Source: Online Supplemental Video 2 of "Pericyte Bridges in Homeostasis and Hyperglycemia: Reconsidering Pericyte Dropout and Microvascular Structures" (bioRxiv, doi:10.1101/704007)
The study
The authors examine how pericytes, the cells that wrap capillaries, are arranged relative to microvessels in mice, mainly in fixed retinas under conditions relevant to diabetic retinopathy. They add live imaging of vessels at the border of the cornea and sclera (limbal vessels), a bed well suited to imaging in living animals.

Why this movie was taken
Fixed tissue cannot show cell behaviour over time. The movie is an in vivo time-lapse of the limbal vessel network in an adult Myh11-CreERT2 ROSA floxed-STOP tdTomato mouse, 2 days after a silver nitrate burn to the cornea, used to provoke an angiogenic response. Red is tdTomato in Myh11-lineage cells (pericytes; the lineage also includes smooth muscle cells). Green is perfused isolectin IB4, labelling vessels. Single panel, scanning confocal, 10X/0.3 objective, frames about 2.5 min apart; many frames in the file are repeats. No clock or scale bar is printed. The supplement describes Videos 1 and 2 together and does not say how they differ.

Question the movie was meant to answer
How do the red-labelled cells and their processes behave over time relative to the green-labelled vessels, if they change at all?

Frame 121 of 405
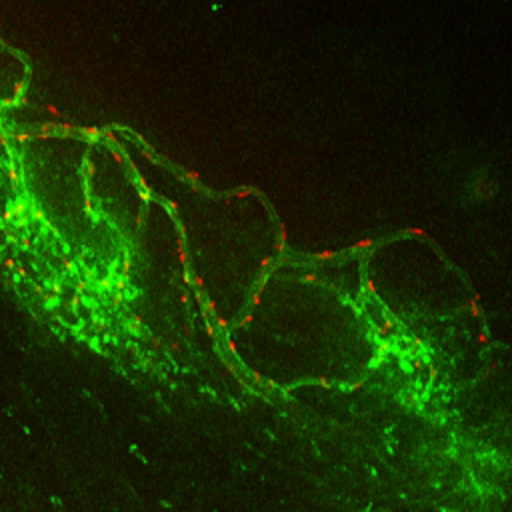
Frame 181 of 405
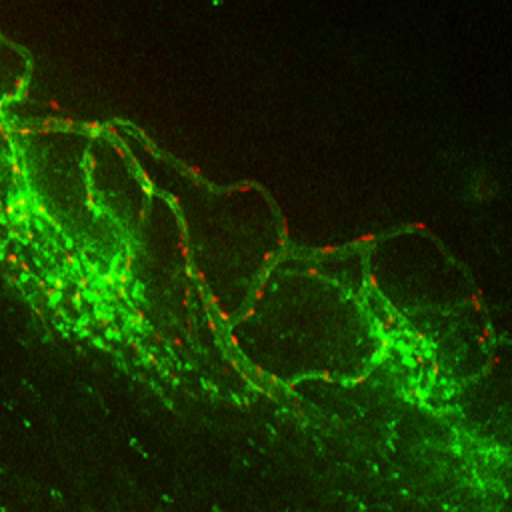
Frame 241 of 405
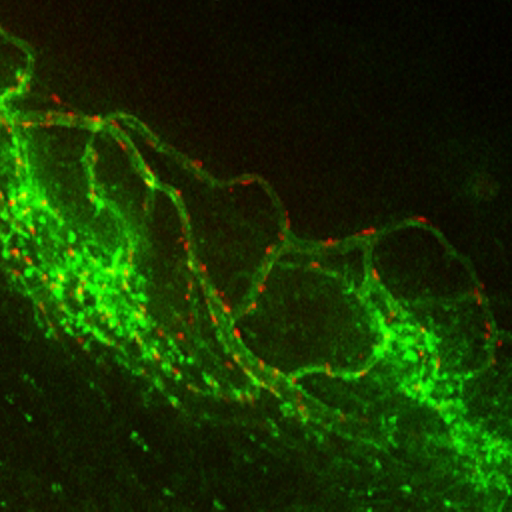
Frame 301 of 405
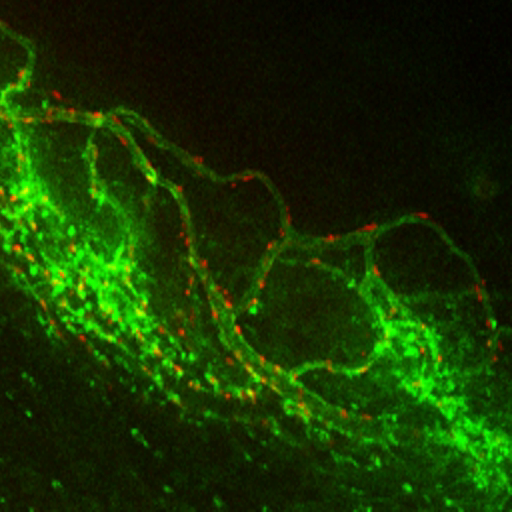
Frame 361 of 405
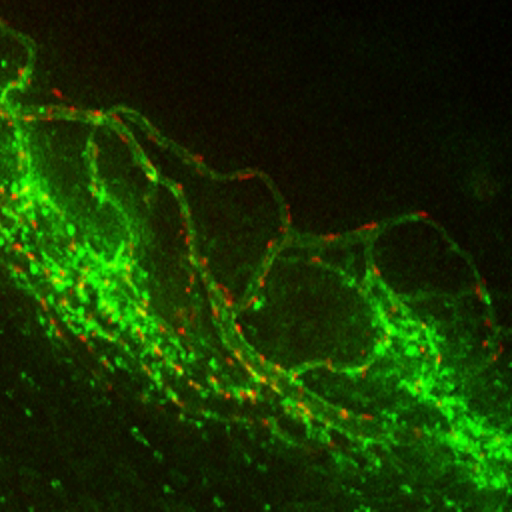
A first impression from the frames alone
Reversible excursion of a lineage body along the vessel wall, out and back to its parent cell. Frames show the lowest lineage cell drawing out along the outer wall. A bright tip with a faint tail advances about two body lengths, separates from the cell, then returns and merges with it by about frame 376, while nearby lineage cells keep their spacing. In adult brain, pericyte processes are known to change mainly over days with fixed somata, so a full cycle within tens of minutes would be fast. Inference: a process that probes bare wall and retracts, perhaps because burn signals loosened adhesion. A small motile cell or fragment remains possible. If it is a process, fixed tissue would show its mid-cycle state as an isolated lineage fragment.

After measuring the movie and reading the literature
A red body leaves its vessel cell, then returns
Beside an injured mouse cornea, one small labelled body, either part of a vessel-wrapping cell or a second such cell, moved about 17 micrometres along the outside of a vessel and rejoined its starting point within about 45 minutes, whereas most bodies that moved away in these movies did not come back.

Two tests that would settle this cannot be run: there is no nuclear label or depth stack to count cells, and no unburned eye to test the burn.

What is seen is one event. A red Myh11-lineage body on the far bend of the outer limbal loop makes a round trip. The file holds 27 separate images over 65 min, and the tissue slides about 17 px, so positions were read against a neighbouring cell. The starting site stays within 2-3 px. A tip draws out from 17.5 min, stands 18-19 px away (about 17 um) from 35 to 45 min, hangs at 12-15 px, closes to 5.7 px, and is one body in the last image only.

The first reader was right about the motion but not the surroundings. The next cell up also split, and its round part went about 20 px without returning. These adjacent sites gave the two largest excursions of 179 tracks.

Returning is the exception. Bodies displaced over 10 px number 4 of 179 tracks here and 9 of 285 in Video 1; one in each comes back within half its maximum. Under a stricter 40% rule this event is missed, because the tracker ends on the tip side of the merged cell.

What moved is undecided. A tail joins tip and parent early and again at u25-u26, as for one extending and retracting cell. In seven images between, u15-u21, the gap is no brighter than matched background; u22-u24 are marginal, and a laxer test shows slight excess throughout. A trailing process in Video 1 is readily visible, but belongs to a brighter cell. The tip is compact and at first outshines what stays behind. I slightly favour a shuttling body or second cell (45%) over a process (38%). Focus shifts, so brightness is weak evidence. Lectin signal argues against a phagocyte for the tip, less so for the neighbour.

The Video 1 case is partial: 6.4 px from its anchor, out to 20.1, back to 11.7, having begun at 2.8. By eye it is the site of Fig 7C. The figure catches the outward leg of a partial excursion; its claim of leaving the vessel is not overturned.

The nearest paper is the source itself, which reports minute-scale departure and extension but, in what I read, no return. Adult brain work describes process extension and retraction over days with fixed somata. What remains new is one full and one partial return at minute scale. It is a modest caution that a single image cannot tell departure from excursion. Burn-loosened adhesion and wall probing are speculation.

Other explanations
1. One cell whose swollen-tipped process extends and retracts through a thin link (the first reader's view). About 38%. For: continuous tail at u8-u14, faint gap signal at u22-u24, clear link at u25-u26, fixed parent. Against: no link above background at u15-u21; the tip outshines the parent at first.
2. Phagocyte with tdTomato debris, or a fragment. About 10%. For: compact bodies, inflamed tissue, and the neighbour's body sometimes above lectin background (34 at u14, 39 at u19). Against: the tip is at -7 to -27 from u9.
3. Focus, drift or display artefact as the full cause. About 4%. Focus does change: a lower neighbouring cell rose 57 to 157 while upper ones fell, so brightness is weak evidence. It cannot move one body 19 px out and back beside a steady parent.
4. Identity swap. About 3%. The other body is about 10-15 px away.

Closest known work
Nearest: source preprint 10.1101/704007, opened. Same movies, minute-scale off-vessel migration and extension. Left as new: one body's return and re-merger, and a partial second case.
PMC6057109, opened by passages: adult brain pericytes slightly extend and retract process ends, with regrowth after ablation over days and fixed somata; it cites zebrafish pericytes crawling by extending and contracting processes. Same: extension and retraction. Differs: days, brain, no separate body.
PMC6045577, opened in part: sutured mouse cornea, mural cells followed over days; four-hour movies are of endothelial filopodia. No pericyte out-and-back in passages read.
PMC6770602, opened by passages: NG2 pericytes in aortic explants move in bursts, 30 min sampling, ex vivo.
PMC11709874, opened: weekly brain imaging, no such event.
PMC9547063, PMC9348820, PMC7644104: search text only.

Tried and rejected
Right-edge green registration underestimated drift and was replaced. The strict automatic return rule found 0 events in this movie; the event rests on peak positions read from a check. My first gap test suggested about ten link-free images; the stricter null cut this to seven. Summed red cannot decide one or two cells because focus changes. A lectin-positive phagocyte was tested and not found for the tip. An earlier reading that Fig 7C's departure is undone was narrowed to a partial return. Nine searches found no rapid pericyte out-and-back, which is not proof of absence.

